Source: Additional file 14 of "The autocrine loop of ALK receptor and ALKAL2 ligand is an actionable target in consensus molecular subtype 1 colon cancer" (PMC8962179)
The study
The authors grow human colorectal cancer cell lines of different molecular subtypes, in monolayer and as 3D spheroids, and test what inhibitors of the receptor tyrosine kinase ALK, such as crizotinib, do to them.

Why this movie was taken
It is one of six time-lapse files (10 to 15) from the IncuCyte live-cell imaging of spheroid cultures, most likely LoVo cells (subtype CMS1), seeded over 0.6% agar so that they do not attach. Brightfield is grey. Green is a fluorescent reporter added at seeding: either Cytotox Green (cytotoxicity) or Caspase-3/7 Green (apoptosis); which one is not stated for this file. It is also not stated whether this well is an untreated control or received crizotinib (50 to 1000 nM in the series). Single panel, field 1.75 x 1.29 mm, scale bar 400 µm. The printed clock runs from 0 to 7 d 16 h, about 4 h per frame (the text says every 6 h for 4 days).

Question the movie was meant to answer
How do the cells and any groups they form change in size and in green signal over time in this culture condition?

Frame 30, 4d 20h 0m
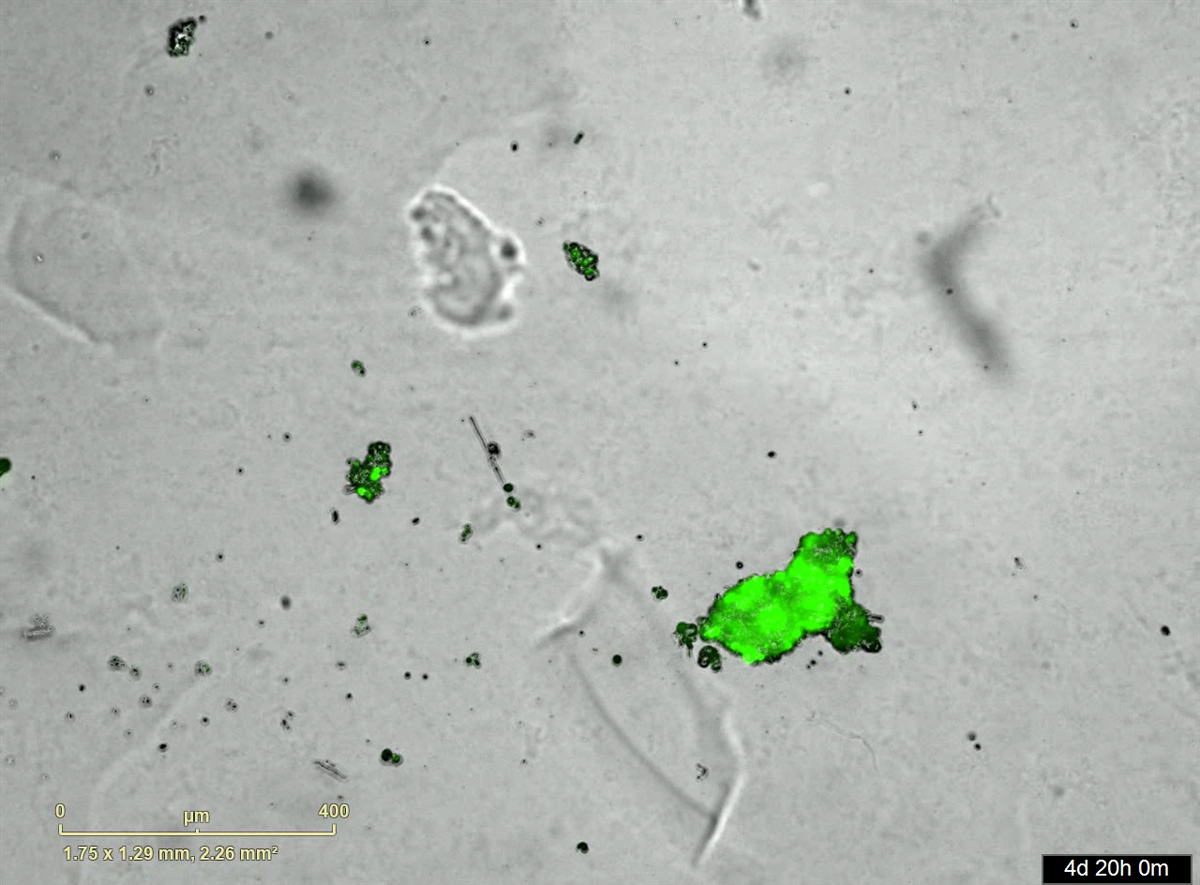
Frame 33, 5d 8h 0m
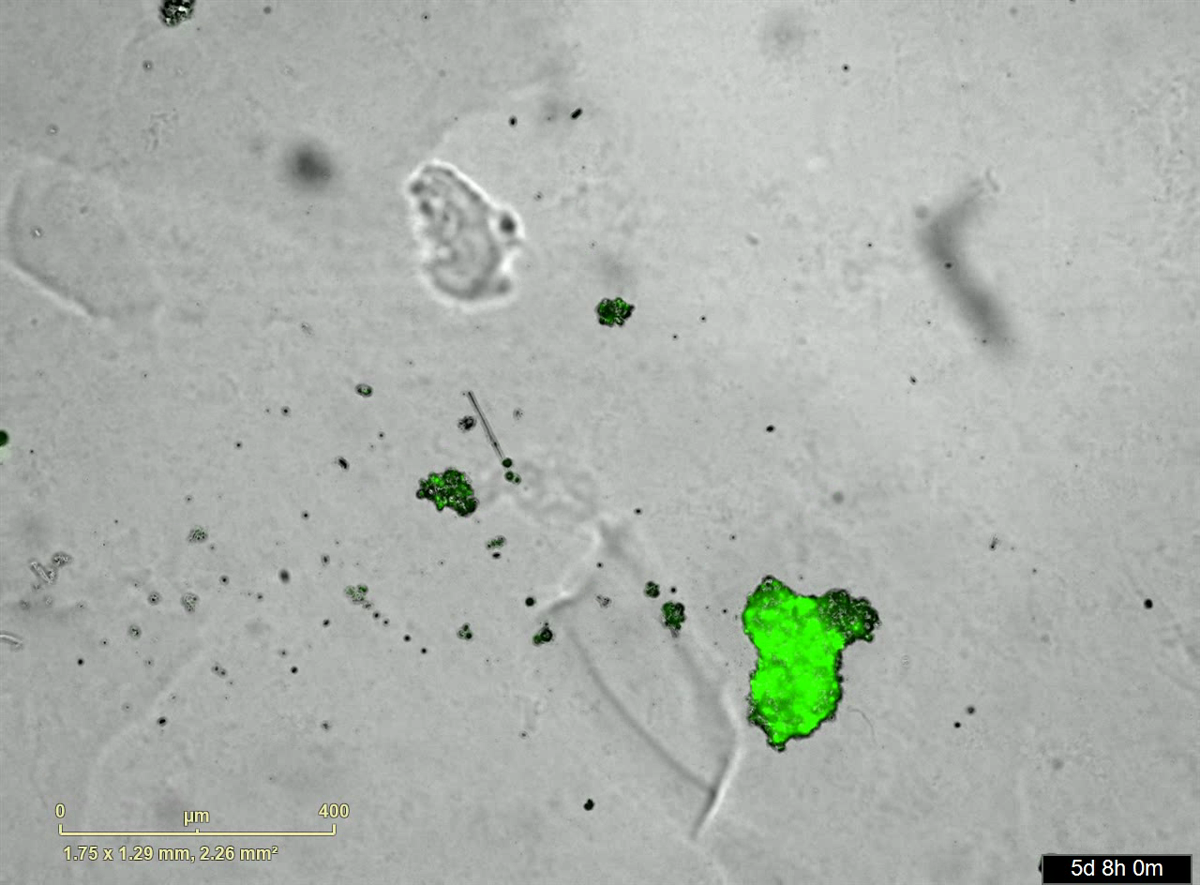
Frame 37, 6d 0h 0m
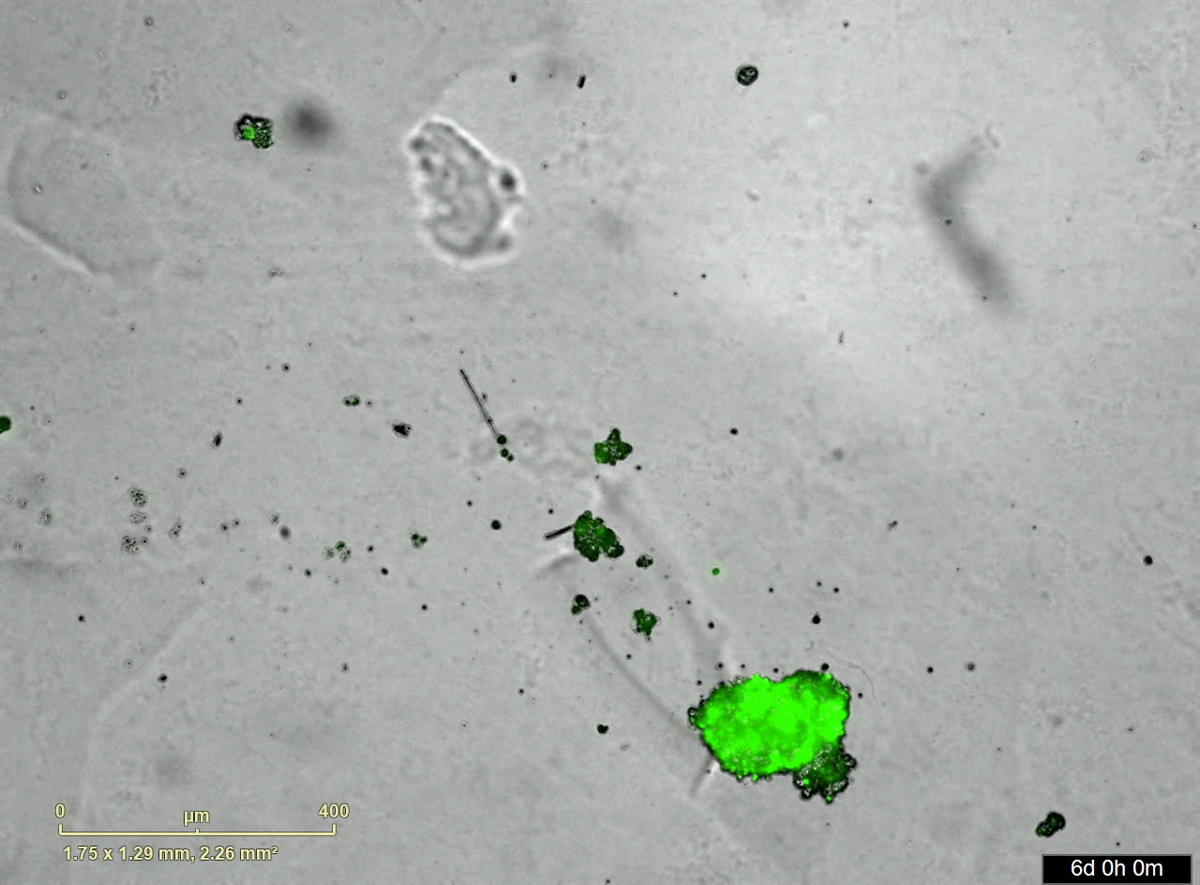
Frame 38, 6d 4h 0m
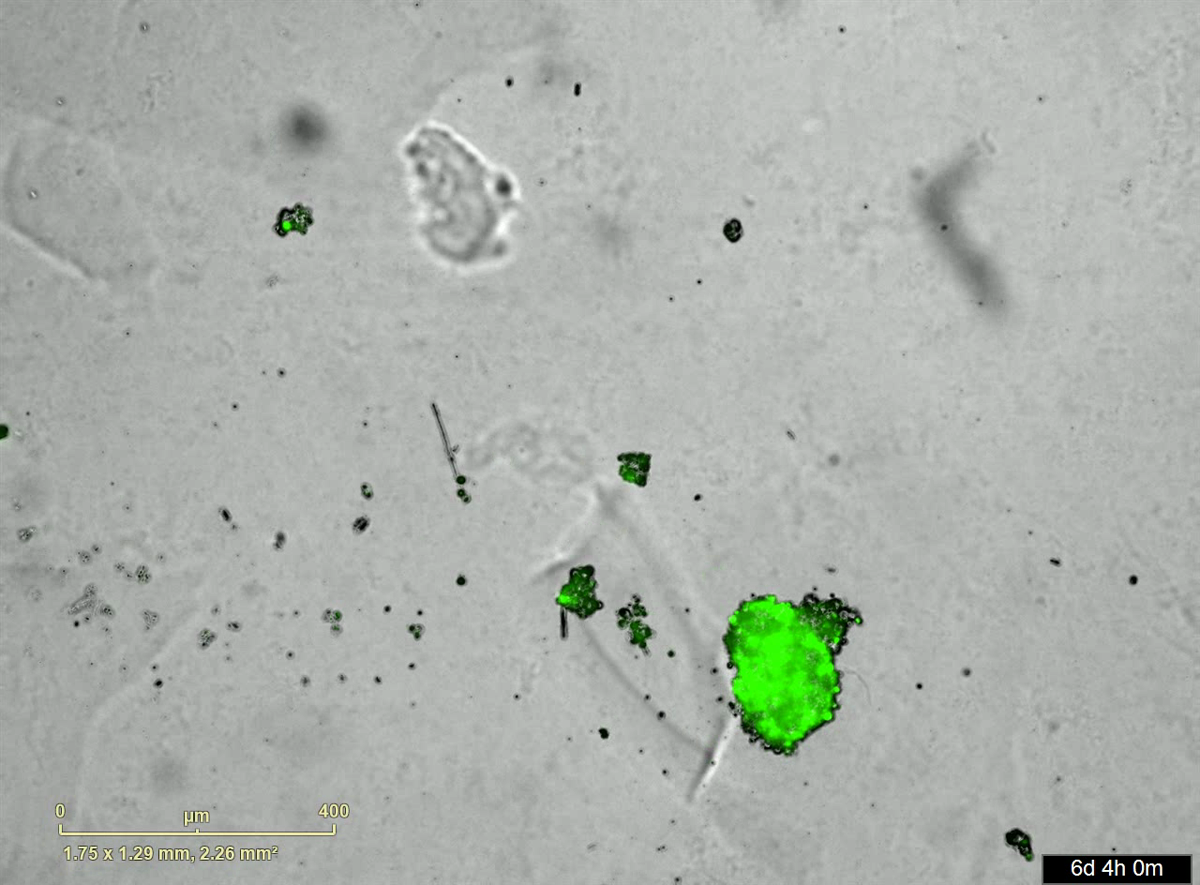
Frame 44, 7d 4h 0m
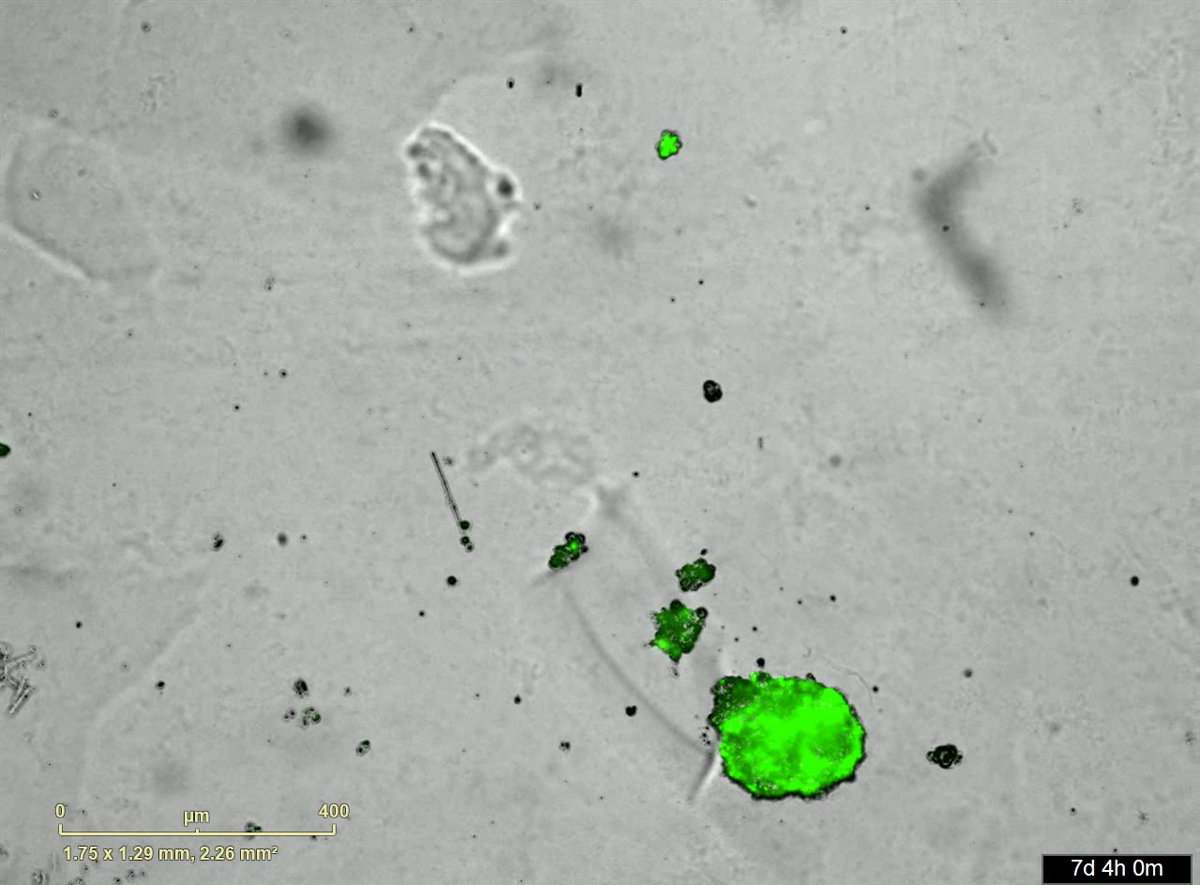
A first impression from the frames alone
A weakly labelled domain persists for three days against heavily labelled tissue. The arm still has many bright cells at 4 d 0 h, is mostly dim by 4 d 12 h to 4 d 16 h, and keeps a fairly sharp border with the saturated body through many orientations. A viewing angle effect therefore does not explain it. Loss of bright spots in tissue that is joined to dying tissue is unexpected if death simply spreads by contact or by a shared poor environment. Inference: it could be a better-surviving group that shed its dead cells, or an older dead region whose dye-bound DNA has faded. These readings are opposite in meaning, and only the first would be a surviving or tolerant subpopulation.

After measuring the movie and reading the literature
A dim lobe stays on a bright spheroid
When clusters of colon cancer cells merge into one brightly death-stained mass, one lobe keeps only weak stain for over three days, but the one unattached cluster of similar size followed nearby is about as dim, so dimness alone does not show that the lobe is a drug-tolerant survivor.

No test available here can say whether the dim arm is alive: there is no viability marker and no second dye. What follows concerns one lobe in one movie.

Around day 3 to 3.5 two large, already strongly green masses and several small dim clusters fuse into a three-armed body. Aligning the outline keeps one arm at the same place on the body, 159 to 181 degrees, in 25 of 25 frames (22-46), most securely to frame 41. Its median green falls from about 100 at 4 d 0 h to 55 at 4 d 12 h and is 33-69 afterwards; its bright fraction falls from 0.18 to nearly zero. Body tissue at equal distance from the edge reads 169-203. Background is constant. Viewing angle cannot explain the lasting contrast, but the loss flickers (0.18, 0.00, 0.07, 0.00), and frame 25 is a peak above earlier values of 0.02-0.08.

The surprise is weaker than it seemed. Within single frames, label rises with cluster size in 20 of 20 frames in four treated-looking movies, significantly in 12. Against this, among small clusters alone the relation is often not significant. One free cluster of the arm's size has median 41.5 against the arm's 48.5 over 18 frames; the arm is brighter in 11 of them. That cluster also lost its bright spots, between frames 31 and 35, without touching the large body. Small dim lobes occur in 3 of 3 other treated-looking movies, properly measured only in file 15. The simplest account, about 60%, is that a small cluster joined late and kept a small cluster's label. Its founder could not be traced, so this is inference.

The later dimming stays open. Against healthy tissue, the arm does not grow, shrinks from 2,004 to 766 px after day 6 as it flattens or is covered, and is greener than the growing rim of control-looking file 13 (3-7, days 5-7). Against fading, the body does not fade. For fading, the smallest free objects fall from 44 to 5-7. Drug arrest could hide survivors, and the paper's Fig. 5 shows viable-looking treated spheroids at 15 days.

The paper's Fig. 3C-F averages over the largest object; the passages, figures and supplements opened do not mention a lobe. The nearest opened paper proposes retained dead cells in larger spheroids and reports fading dye (PMC11374025).

Verdict: a real, tracked domain, most likely an ordinary result of cluster size and joining time, and a caution about averaging a fused object; not evidence of tolerance. Treatment and dye are inferred.

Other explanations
These address the later dimming and are not exclusive of the explanation above.
A. Lost or faded label in dead tissue (about 35%). For: free objects of 60-300 px fall from median 44 (frame 7) to 5-7 (frames 40-46); grey, weakly labelled debris accumulates. These were not followed one by one. Against: the longer-labelled body does not fade.
B. Surviving group that shed its dead cells (about 25%). For: bright cells go while area is kept. Against: no growth, later shrinkage; it is greener (33-69) than the control-looking file 13 rim (3-7 at 3-12 px depth, days 5-7; 4-10 at day 4). The free cluster is equally green away from the body, so scatter from the body need not be invoked. Drug arrest could still hide survival. Shedding of identified cells was not observed.
C. Orientation or focus as part of the frame 25-28 step (about 30%). For: flicker 0.18, 0.00, 0.07, 0.00 as the body rocks. As the whole explanation under 5%: dim in every pose for three days.
D. Thinner tissue in a widefield image (contributor, size unknown). For: size relation. Against: three- to fourfold difference at equal edge distance. Height in z was not measurable, so this is not excluded.
E. Display rescaling (under 5%): constant background.

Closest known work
PMC11374025 (opened), the nearest opened paper: live-dead imaging of glioblastoma spheroids for up to 10 days. Same: proposes that in larger spheroids dead cells decompose less and stay in the spheroid, and reports that fluorescence may fade with time (stable to about 4 days). Differs: other cells, drug and dye; no fusion. What is left as new is only the sight of one dim lobe keeping its identity on a labelled fused body.
PMC8962179 (source, opened): same movies; lobe not described.
PMC5509331 (abstract opening only): apoptotic cores in larger chondrosarcoma spheroids, untreated.
PMC7387529 (abstract opening only): mechanics of spheroid fusion, no death label.
PMC6976639 (abstract opening only): drug response of differently sized A431 spheroids.
Seven searches of titles and abstracts found no paper on a dim lobe fused to a labelled body.

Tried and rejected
Viewing angle as the full cause (rejected by outline registration). Display rescaling (rejected). Pure edge-thinness (disfavoured at matched edge distance; z height unmeasured). Loss of bright spots as unique to joined tissue (rejected, one free cluster does the same). My earlier claim that arm and free cluster are indistinguishable (withdrawn: arm brighter in 11 of 18 frames). Pooled size correlation with repeated objects (replaced by per-frame tests). Growth as a sign of survival: none in the arm; the same colour-threshold measurement finds the file 13 control growing from 38,904 to 222,098 px. Tracing the founder cluster before frame 22 failed. Search on loss of dead-cell dye found mainly bacterial papers.

